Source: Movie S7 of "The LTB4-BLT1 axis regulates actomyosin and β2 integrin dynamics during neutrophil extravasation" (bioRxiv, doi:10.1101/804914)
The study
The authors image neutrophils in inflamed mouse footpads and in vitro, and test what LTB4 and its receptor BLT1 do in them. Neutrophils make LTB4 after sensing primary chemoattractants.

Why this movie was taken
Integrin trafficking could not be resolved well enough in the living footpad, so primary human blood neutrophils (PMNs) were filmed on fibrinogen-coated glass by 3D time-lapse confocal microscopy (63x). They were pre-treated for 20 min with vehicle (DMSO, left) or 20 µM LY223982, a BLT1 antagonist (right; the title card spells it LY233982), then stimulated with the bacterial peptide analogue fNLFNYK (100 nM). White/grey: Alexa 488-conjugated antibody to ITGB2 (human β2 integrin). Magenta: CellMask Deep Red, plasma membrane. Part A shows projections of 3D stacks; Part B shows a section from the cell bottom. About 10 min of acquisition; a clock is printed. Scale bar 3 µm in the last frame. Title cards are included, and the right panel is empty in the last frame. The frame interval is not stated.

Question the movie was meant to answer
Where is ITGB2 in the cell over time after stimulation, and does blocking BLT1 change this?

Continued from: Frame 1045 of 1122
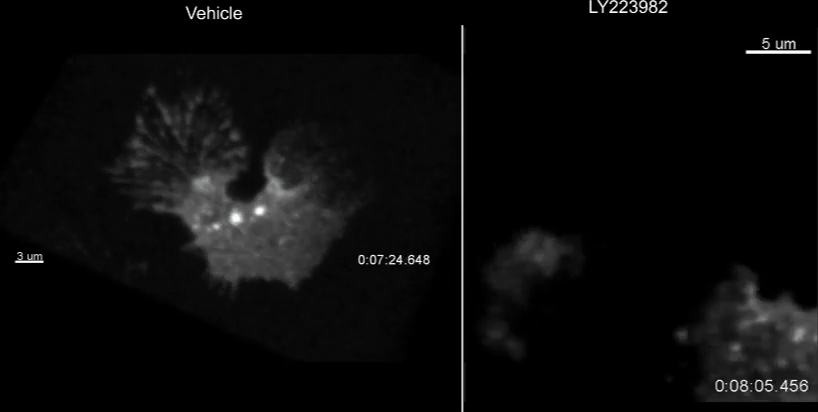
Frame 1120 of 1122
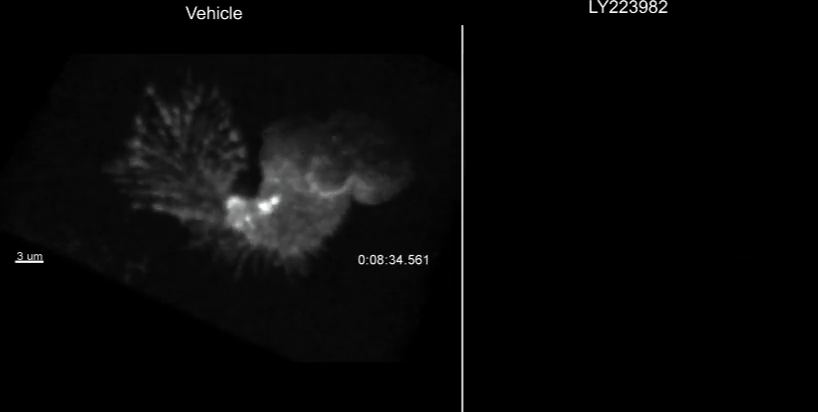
The vehicle neutrophil is drawing its body off its rear and toward the new front. The rear fan of beaded ITGB2 strands stays in place while the body's near edge pulls away several micrometres, leaving fine fibres along its free margin. A broad two-lobed front, largely ITGB2-dim, expands by 8:34, with a curved ITGB2-rich line that is probably a fold. The bright spots slide about 1.5-3 µm with the body, trailing ones furthest, and converge into a dense cluster at its rear. They are therefore not fixed to the glass as the strands are: sliding adhesions, uropod-like gathering or held vesicles would fit.

The first LY223982 cell still lacks a lasting foothold. Its curved patch breaks up by about 8:18, and one compact basal ITGB2 patch then moves some 5-6 µm between 8:18 and 8:53 instead of holding to the glass. The second treated cell, however, keeps two spots nearly stationary for most of a minute or longer while a dim margin spreads beyond them, so blockade does not abolish anchoring or protrusion. The data suggest BLT1 aids stable, polarised ITGB2 organisation, but with so few cells they cannot establish it. The treated panel empties at the end because its recording stops.

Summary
Human neutrophils convert a formyl-peptide signal into β2-integrin adhesion, actin-driven spreading and polarity; the LTB4 they are known to make can reinforce this through BLT1. At time zero the cells were compact, with patchy ITGB2. The vehicle neutrophil spread to about 18-19 µm by 1:34, its membrane advancing ahead of ITGB2 clusters. It then drew in its skirt, leaving beaded ITGB2 strands that stayed fixed from about 4:06 to the end. The ring in section was probably mostly the dome's wall. New lobes from about 4:48 led to a lamella by about 6:18, with bright ITGB2 spots behind it. These held for about a minute, then slid 1.5-3 µm with the body from 7:24 into a dense rear cluster by 8:34.

The first LY223982 cell stayed tall and narrow-footed, yet its initially faint ITGB2 signal nearly tripled by 3:11. ITGB2 repeatedly concentrated and dispersed (5:48, 6:32, 8:16), then concentrated again at 9:13, without a lasting lamella. The cell was not stuck: its footprint ended about 14 µm from where it was at 1:30. The second treated cell spread a broad, spotted base by 6:59 and later kept two nearly stationary spots.

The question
The movie answers partly. In the vehicle cell, ITGB2 moves from a dispersed distribution to basal clusters (frame 622), then to fixed rear strands and a row of spots behind a lamella (frames 349-445, 904-1045), and finally to a rear cluster with trailing strands (frame 1120). With LY223982, ITGB2 still clusters and reaches the base, but in the first cell contacts come and go as it travels, with no durable polarised layout (frames 334, 445, 763-1045). The second cell shows that blockade does not abolish spreading, anchoring or protrusion. BLT1 may therefore support stable organisation rather than clustering itself. Few cells, different starting states and unmatched display limit causation; surface integrin, vesicles and active integrin cannot be separated.

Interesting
1. The vehicle cell has two ITGB2 pools: beaded strands stay behind while bright spots slide with the body (frames 433-475, 1120). They may differ in ligand binding or cytoskeletal linkage, or the spots may be vesicles, which the study itself counts in these conditions. I am confident of the motion, not the cause. Activation-specific antibodies, TIRF and photobleaching could test this.

2. In the LY223982 cell, CellMask gathers before ITGB2 at 8:03-8:16 and 9:00-9:13. Folding or contraction may concentrate membrane and carry integrin with it. I am moderately sure of the order, but overlap in projection could mislead. Faster volumetric imaging, Fab labelling and myosin inhibition would help; Fab would also test antibody crosslinking.

3. The first treated cell travels on small, changing contacts and leaves no strands, whereas the second spreads (frames 904-1120). BLT1 feedback might shift a cell from weakly adherent crawling to anchored spreading, or the cells may simply vary. I am confident that the first cell moves, because spots in the second stay fixed meanwhile; confidence in a BLT1 effect is low. Many cells, varied fibrinogen densities, a second BLT1 antagonist, and LTB4-synthesis inhibition with LTB4 add-back would test this.

